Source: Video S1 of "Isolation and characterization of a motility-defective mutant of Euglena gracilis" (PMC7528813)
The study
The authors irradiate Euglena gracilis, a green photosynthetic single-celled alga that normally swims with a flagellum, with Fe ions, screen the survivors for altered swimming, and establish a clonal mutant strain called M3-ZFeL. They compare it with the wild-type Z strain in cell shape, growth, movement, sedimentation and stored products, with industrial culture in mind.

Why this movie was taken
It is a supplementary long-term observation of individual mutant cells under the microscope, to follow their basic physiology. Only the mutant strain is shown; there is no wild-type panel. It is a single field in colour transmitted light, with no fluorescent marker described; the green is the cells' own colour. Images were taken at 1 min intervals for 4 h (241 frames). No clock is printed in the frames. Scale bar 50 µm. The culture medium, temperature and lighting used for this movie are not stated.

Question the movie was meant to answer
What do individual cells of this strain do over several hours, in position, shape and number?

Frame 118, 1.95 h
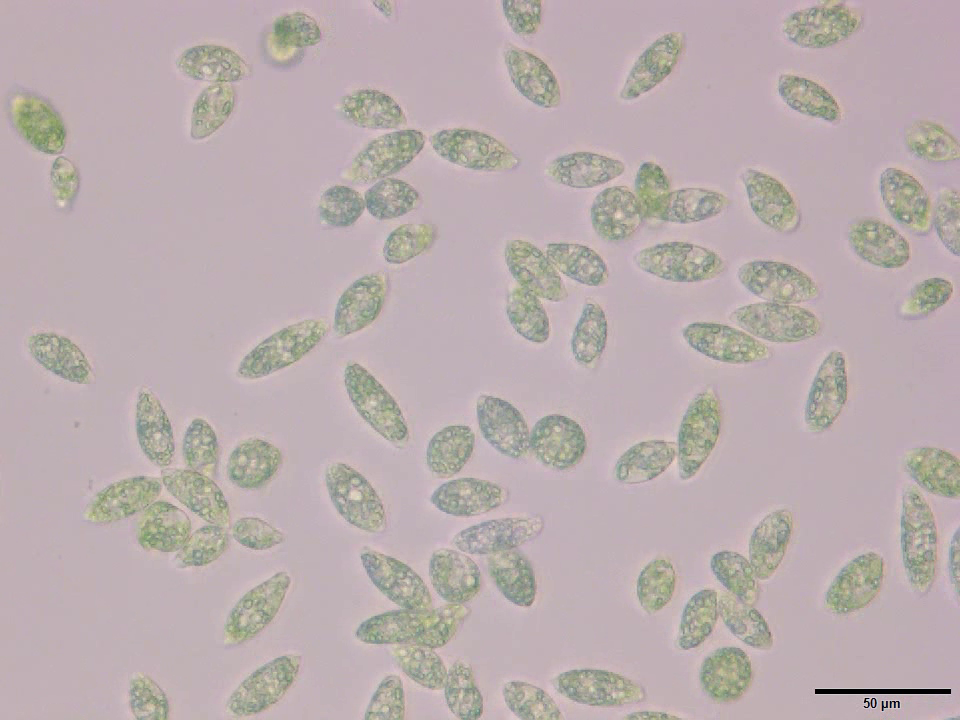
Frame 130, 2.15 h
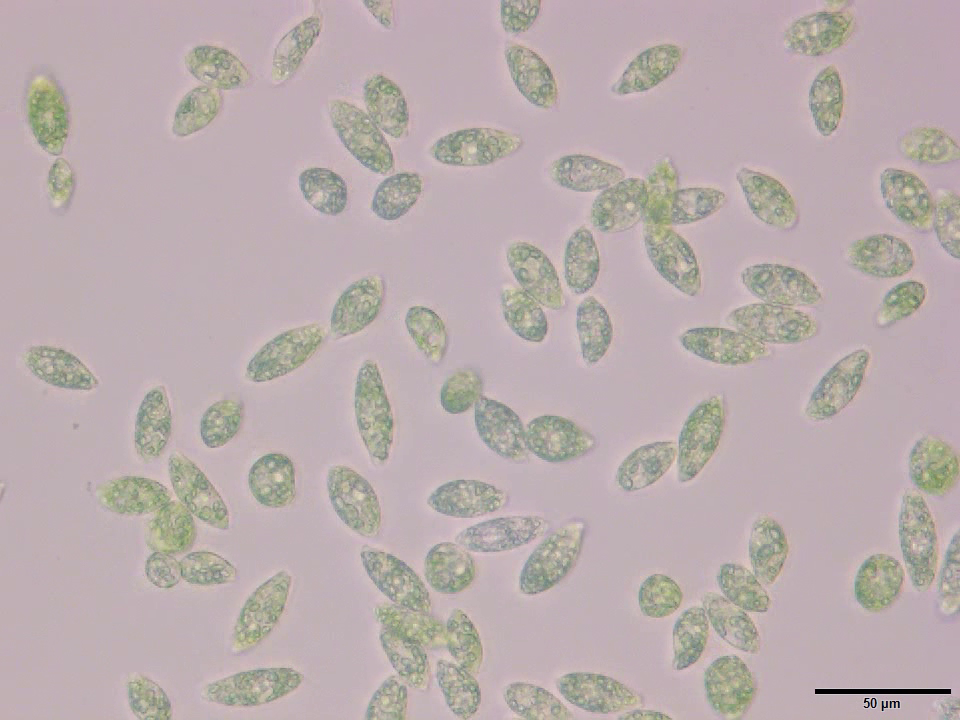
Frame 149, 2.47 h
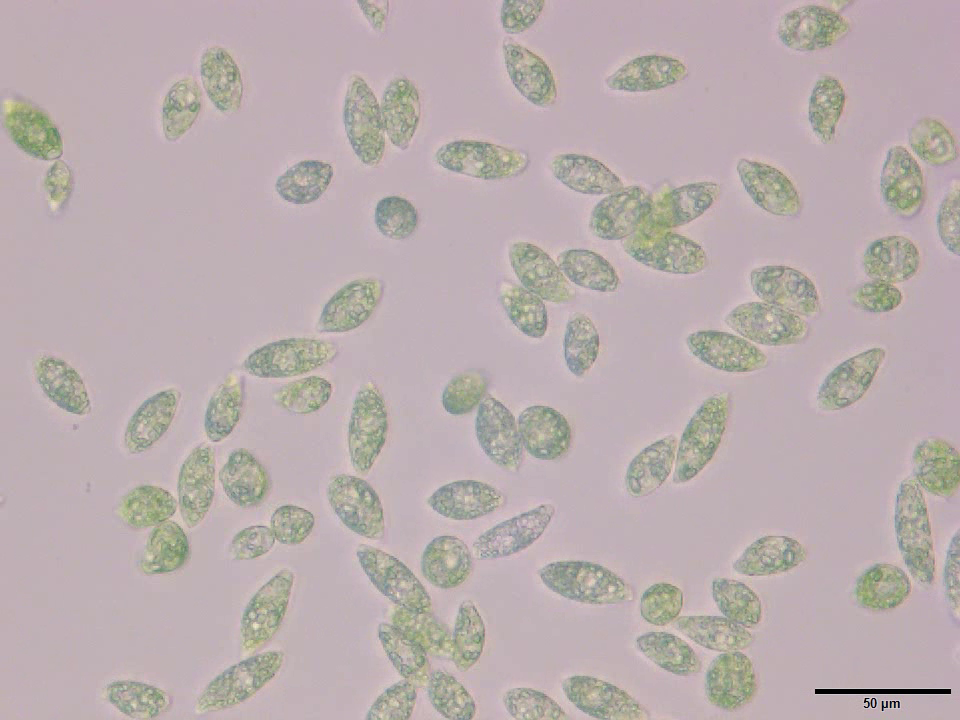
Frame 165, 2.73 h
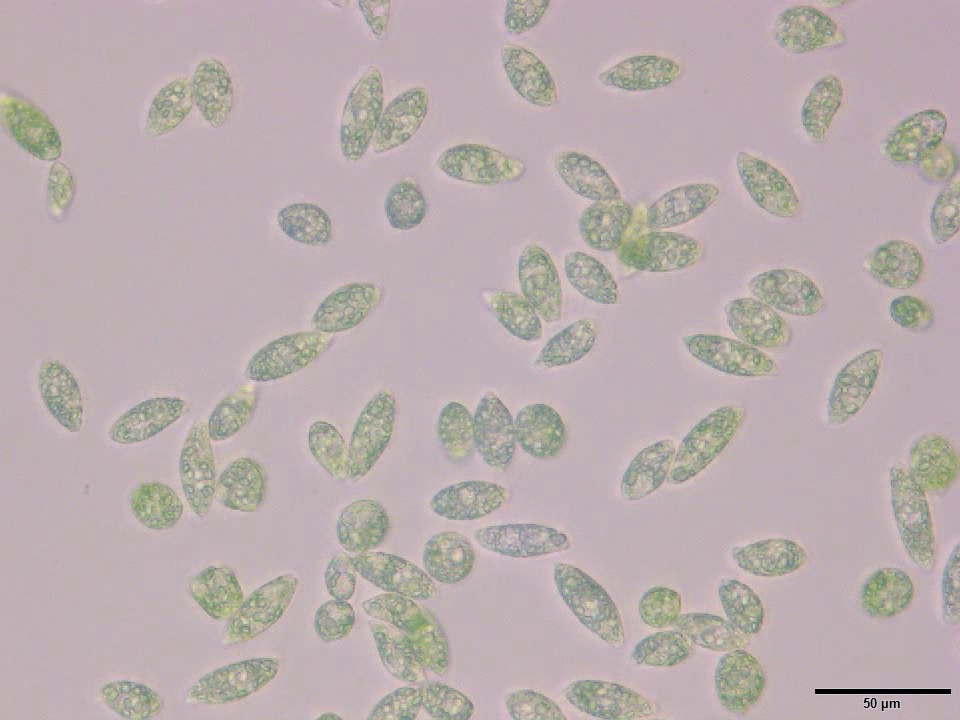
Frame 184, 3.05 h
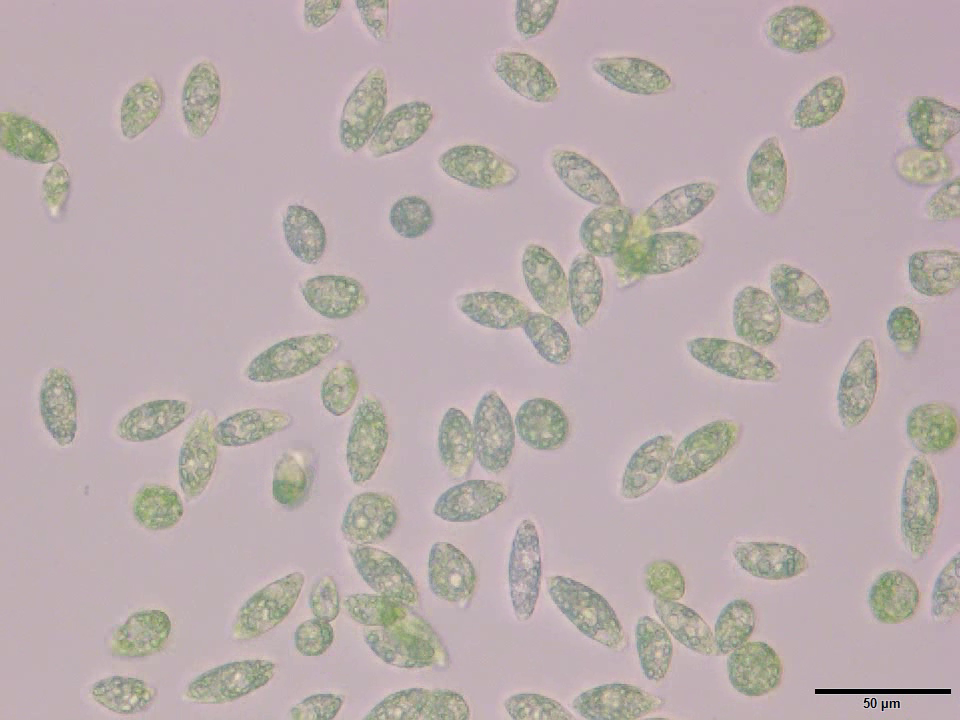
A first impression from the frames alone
Late dividers seem to round up in near-parallel and hold the ball for well over an hour before cleaving. Seen in sampled frames: these four cells are compact balls from roughly 1.95-2.3 h and open clefts or lobes at about 3.5-3.95 h. The dense upper-central cell was also round from early in the movie until its cleavage near 1.0 h. Ordinary contractions reverse within minutes. Known: Euglena rounds up before division. Inference: a long, nearly fixed rounded interval, rather than roundness itself, may mark mitosis or commitment, so the late burst may have been set before 2.3 h. Identity between sampled frames needs full tracking.

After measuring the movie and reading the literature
Dividing Euglena stay short and rounded before splitting
All eight Euglena cells clearly seen splitting in this movie were short and rounded for about an hour or more beforehand, but only five stayed a true ball for over an hour, five other large cells did the same without being seen to split, and such rounding was already largely known.

What cannot be tested comes first: there is no DNA marker, no wild type, no second movie, and recording stops at 4 h, so mitosis and commitment are not shown.

The first reader saw four cells that looked like balls near 2 h and were cleaving near 3.5-3.95 h, and proposed that a long, nearly fixed round interval marks commitment to division. I segmented and tracked all 241 frames. All four cells do divide, with four more clear divisions elsewhere.

The rounding is real but looser than described. All 8 of 8 dividers had an aspect ratio below 1.5 for at least 56 min before the cleft. Only 5 of 8 were a true ball (below 1.3) for over 60 min; the other three measured 52, 36 and 29 min. The shortening itself was seen in 6 of 8. The ball is not fixed: all eight re-extend at times, and the trio cell, counted as a ball at 1.95 h, flips between ball and spindle until frame 133. Top right was still a spindle at 1.95-2.3 h.

A long ball does not by itself predict division. Five large cells held one for 62-126 min with no seen cleft, so 5 of 10 large long balls are seen to divide. One of these five began re-extending; the other four are cut off near the end, so the true fraction may be higher. Daughters and smaller cells also stay round, and the whole field becomes rounder, 8% to 24-31%. For the association, 16 of 24 large long-tracked cells without a clear cleft never held a ball over 5 min.

Five of eight clefts fall within 18 min (scan p about 0.007), but the window was chosen after looking. Three of those five entered the ball by 2.1 h; the other two entered after 2.3 h. 'Set before 2.3 h' is therefore true of 3 of 5 at most.

The source paper shows one dividing cell in Fig. S1 without timing its round phase; Fig. 1 shows static shapes. The nearest paper, PMC8537169, already describes ball-spindle alternation, a motionless stage ~1.6 h before cleavage, and a need for a spherical shape. Shortening as a sign of mitosis was suggested in 2017.

My reading is ordinary pre-division shortening and rounding (about 80%), with generic rounding of the field the main rival (about 15%). What is left as new is aspect-ratio timing for eight cells of one mutant in one movie.

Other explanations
1. Generic slow rounding of the field (confinement, light, oxygen, daily rhythm), independent of division. For: round fraction rises 8% to 24-31%; five large cells and several small ones hold balls with no seen cleft. Against: 8 of 8 dividers were short beforehand, while 16 of 24 large non-dividers had no ball run over 5 min. About 15% as the main cause; probably contributes.
2. Viewing angle: spindles on end look round. For: a few small green cells are tilted or out of focus. Against: the named cells stay in focus with near-constant area during a gradual change. About 3%; real for some small cells.
3. Identity swaps or segmentation errors. For: the edge cell has one bad stretch (frames 38-72). Against: the ball phases of the named cells were checked by eye. About 2%.
Separate question, not a rival cause of rounding: a shared cue for the late burst. 5 of 8 clefts fall in 18 min; scan test p about 0.007, but chosen after seeing the data, with possibly missed divisions. Cause unknown.

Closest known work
Nearest: PMC8537169 (opened, passages), E. gracilis wild type and colourless SM-ZK in microchambers. Same: fat-spindle/ball alternation, a motionless cell at ~21.7 h cleaving at 23.3 h; 'the cell became round at 01:23', cleavage at 01:57; argues that a spherical shape is needed for division; eyespot loss 78 min on average before nuclear segmentation (10 wild-type cells); and a ~30 min motionless pause without division, like the non-dividing balls here. Differs: no aspect-ratio trace found in the passages read, no M3-ZFeL mutant. Left as new: only per-cell aspect-ratio timing for eight dividers of this mutant, with a count of long balls not seen to divide.
PMC5589772 (opened, passages): shortening may signal onset of mitosis; populations become near-spherical in the light-dark cycle. Differs: no timed single divisions in the passages read.
PMC10455851 (opened, passages): spherical cells as a phenol stress response; roundness is not specific to division.
PMC8309271 (not opened, abstract opening only): circadian gating of division.

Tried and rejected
First segmentation run saved nothing, so a check failed; redone. An automatic split detector missed the known divisions and was dropped; divisions were found by eye, so some near edges or in clumps may be missed. 'Nearly fixed ball' and 'ball from 1.95 h' for the trio cell rejected by minute-by-minute views. Suspected divisions at lower centre (~frame 67) and in the left cluster (frames 98-166, apart from the later left division) were moving or already small cells. A claim that every divider held a ball over an hour was rejected: 5 of 8. Two top- and bottom-border tracks with long runs (2 and 167) were left out as cut by the frame.

